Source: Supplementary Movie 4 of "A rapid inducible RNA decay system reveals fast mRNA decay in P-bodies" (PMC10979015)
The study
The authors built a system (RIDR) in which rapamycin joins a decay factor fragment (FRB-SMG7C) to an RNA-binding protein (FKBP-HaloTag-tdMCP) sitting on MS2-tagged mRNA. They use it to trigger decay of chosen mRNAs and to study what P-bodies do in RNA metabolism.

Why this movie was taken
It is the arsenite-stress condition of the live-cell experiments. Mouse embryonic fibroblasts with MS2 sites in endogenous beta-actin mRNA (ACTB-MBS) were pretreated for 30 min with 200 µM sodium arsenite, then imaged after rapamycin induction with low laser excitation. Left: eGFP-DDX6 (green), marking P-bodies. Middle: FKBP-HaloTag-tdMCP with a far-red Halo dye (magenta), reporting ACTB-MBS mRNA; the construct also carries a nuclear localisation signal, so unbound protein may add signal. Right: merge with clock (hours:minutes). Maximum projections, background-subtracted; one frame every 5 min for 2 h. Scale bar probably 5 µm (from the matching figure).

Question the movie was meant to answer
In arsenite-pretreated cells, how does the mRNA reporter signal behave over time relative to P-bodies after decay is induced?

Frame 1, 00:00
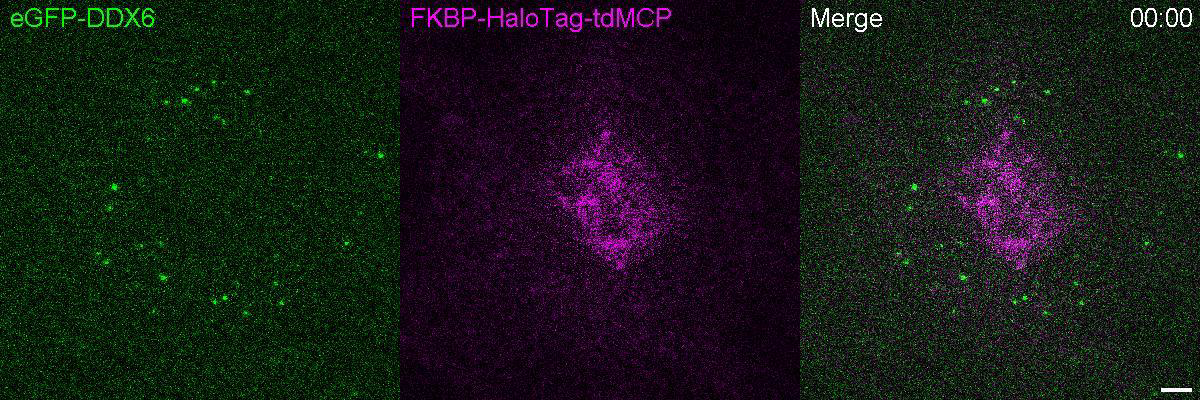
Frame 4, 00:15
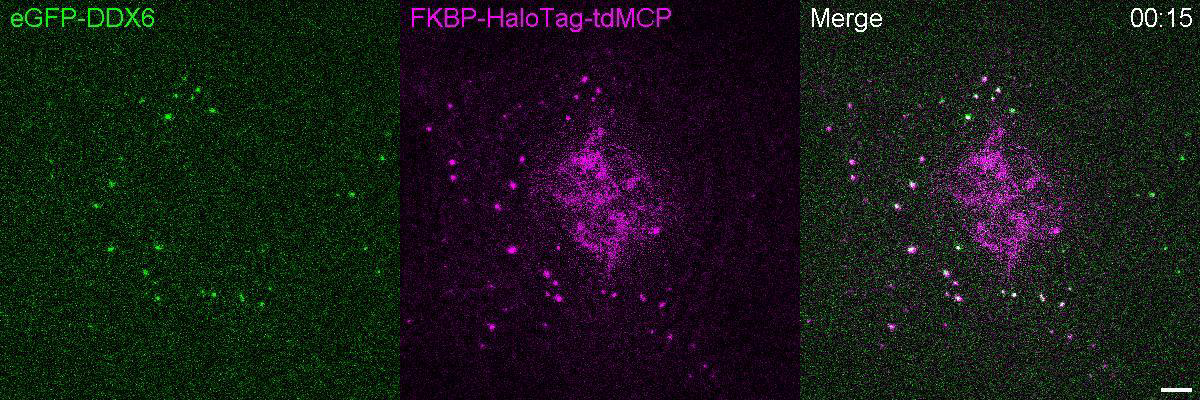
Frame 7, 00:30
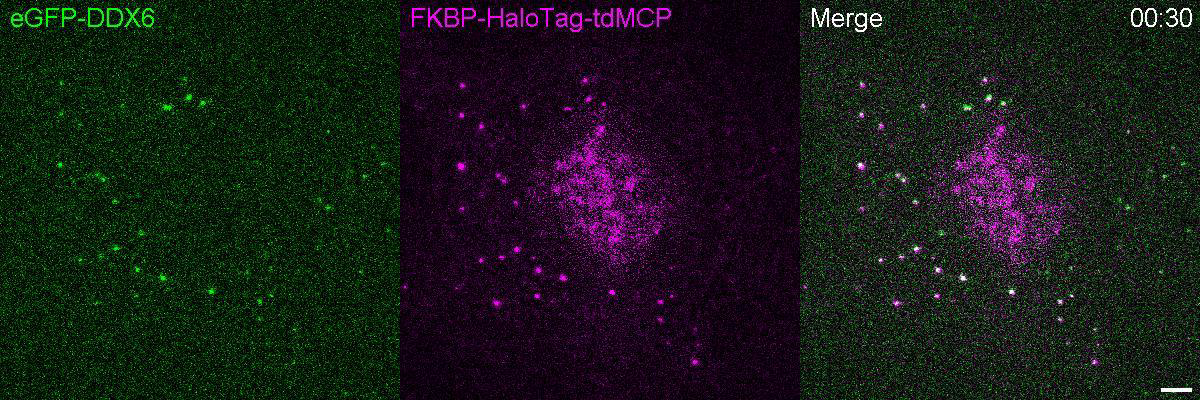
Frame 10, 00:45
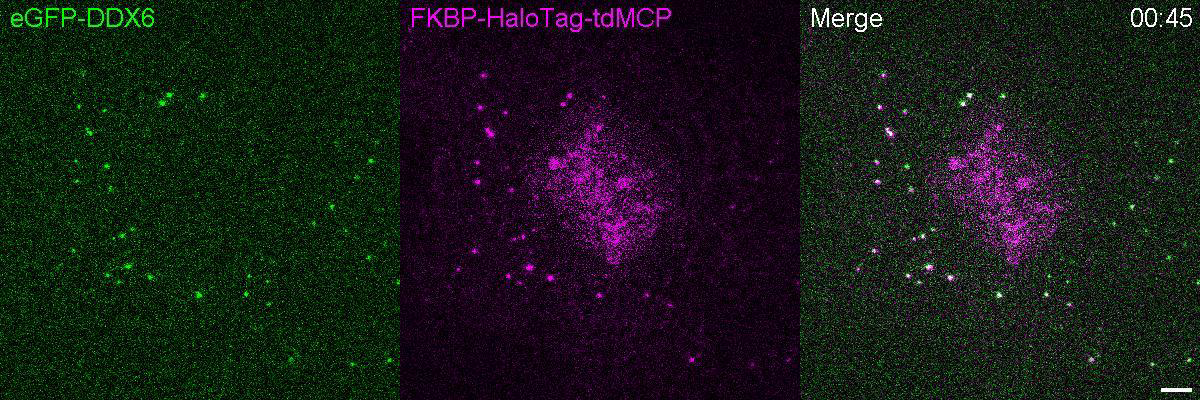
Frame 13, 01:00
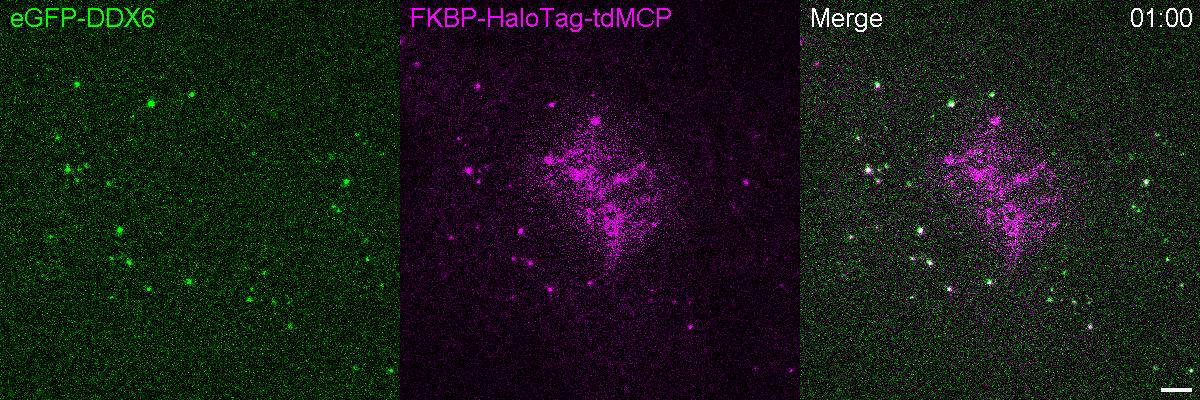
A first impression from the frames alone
Reporter granules form first and gain DDX6 later, a second route to a reporter-bearing P-body. Seen: from 00:10 to 00:20 many outer tdMCP foci are already bright while the DDX6 panel has little at the same sites. By 00:25 to 00:45 most carry a DDX6 punctum. Near the nucleus the order is reversed: DDX6 bodies exist at 00:00 and reporter joins them. Known from other work: the SMG7 C-terminal region recruits CCR4-NOT, which binds DDX6. Inference: clustered SMG7C-bound mRNA may seed a P-body instead of only being delivered to one. Alternatives are stress granules made by the arsenite pretreatment that later dock with or take up DDX6, P-bodies that began below the DDX6 detection limit, or arrival of small DDX6 bodies by movement. The study's arsenite-only cell also gains DDX6 bodies, so part of the DDX6 rise may not depend on rapamycin.

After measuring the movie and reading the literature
Outer mRNA granules brighten before their P-body marker
In one arsenite-stressed cell, fewer than half of the mRNA granules far from the nucleus clearly carried the P-body protein DDX6 at 10 to 20 minutes after decay was triggered, but nearly all did at 40 to 50 minutes; whether the same granules gained it is not shown.

Limits first. This is one cell, sampled every 5 min. Granule identity, the role of SMG7C or CCR4-NOT, and early G3BP1 status cannot be tested in these files, and the one identity test possible is weak for the claim: of 8 weak-starting tracks, 2 rise cleanly in DDX6, 2 slightly or erratically, 2 not at all, and 2 only at doubtful links. One of the two clean tracks is at lower right, outside the reader's region.

What is seen is a population change. On the outer left, 43% of 44 focus-observations at 00:10-00:20 have clear DDX6, against 88% of 32 inner ones in the same frames; at 00:40-00:50 the outer figure is 95% of 40, with reporter brightness little changed. The number of DDX6-positive outer foci rises from 5 to 13. A global display or bleaching effect would not spare the inner foci.

Several measurements limit it. At 00:05, 4 of 5 first outer foci already had DDX6. Of brighter early outer foci, 76% had it. Weak sites are not empty: mean DDX6 is above surroundings and is not bleed-through. DDX6-poor foci also vanish between 00:20 and 00:25, so loss of poor foci may contribute as much as gain.

Other movies do not repeat it: 0 of 2 scorable rapamycin movies show the lag at matched thresholds, though faint DDX6-free foci appear in Movie 2 at a lower threshold. The arsenite-only cell makes essentially no reporter granules but its DDX6 bodies go from 12 to about 30 in an hour, so arsenite may account for some of the DDX6 growth. This cell also has the weakest DDX6 signal relative to noise.

The leading reading, at 0.35, is maturation of faint DDX6 assemblies in some outer granules. Turnover, movement or fusion, and arsenite-driven P-body growth remain serious. No excess of dim puncta was found before induction, but bodies as faint as the early sites would be missed. Stress granules are unlikely.

The paper describes granules on pre-existing P-bodies. Its Fig. 5c shows this cell: outer foci look magenta only in the 15-min overview, but the enlarged crop is inner and order is not discussed. RNA seeding of P-body-like patches is known from artificial granules. What is left as new is the order of brightness in a subset of granules in one stressed cell; a second route to P-bodies is not shown.

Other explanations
1) Turnover of the population (0.20): DDX6-poor foci fade or leave and DDX6-rich ones remain. For: foci with G<3 go 6 to 0 between 00:20 and 00:25 while outer-left foci fall from 17 to 14 and then 11; two non-gaining tracks lost reporter. Against: the number with G>5 also rises, 5 to 13.
2) Movement or fusion of existing P-bodies (0.20). For: at z>7 the total has no strong trend while inner bodies fall 18 to 10 and outer rise 9 to 21; the paper suggests later merging. Against: no DDX6 partner visible in the crops of the two clean tracks.
3) Arsenite alone builds DDX6 bodies (0.15 as main cause; likely contributor). For: 12 to about 30 bodies in an hour without rapamycin, 1 cell. Against: does not explain reporter marking the sites first; time zero differs.
4) Detection limit (0.08). For: weakest eGFP-DDX6 relative to noise here (median body z about 10 vs 15 and 21); M>18 matching shrinks the deficit. Against: it does not remove it, and inner foci do not show it.
5) Stress granules later docking (0.02). Against: foci absent at 00:00 and absent without rapamycin; granules lie beside G3BP1, not on it, at 30 min.

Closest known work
PMC6642089 (opened, selected passages) is nearest in mechanism: RNA-recruiting artificial granules nucleate better and carry DDX6/EDC4/LSM14A patches; the authors conclude RNA seeds assembly. Different: artificial scaffold, no induced decay, DDX6 in fixed cells. PMC10979015 (source, opened): same cell, recruitment to pre-existing P-bodies. Left as new: only the order of brightness, reporter ahead of DDX6, in a subset of outer granules of one arsenite-treated cell. PMC5752201, PMC3191479, PMC3088712: search abstracts only, background on stress and mRNA in granules. Seven searches returned no live-cell report of this order; limited search.

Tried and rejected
Negative peaks as noise control: rejected because clipped noise is skewed; the roughly 80 dim puncta per frame in a check are mainly noise, replaced by local controls. Bleed-through and misregistration: excluded or corrected. Low threshold in Movie 2 gave over 140 outer foci mostly without DDX6; these may be single mRNAs or noise, so an amplitude-scaled threshold was used, giving 96-100% with DDX6 at 00:10-00:20 and 76% by 01:00. This choice matters: faint DDX6-free foci do exist in Movie 2. In Movie 3 the single outer focus at 00:05 was G 3.1 (n=1), then 83% of 6, 80% of 5, 100% of 14. Late dim Movie 3 foci near the nucleus were not used. Earlier headline that granules "gain" DDX6 was narrowed after counting tracks.

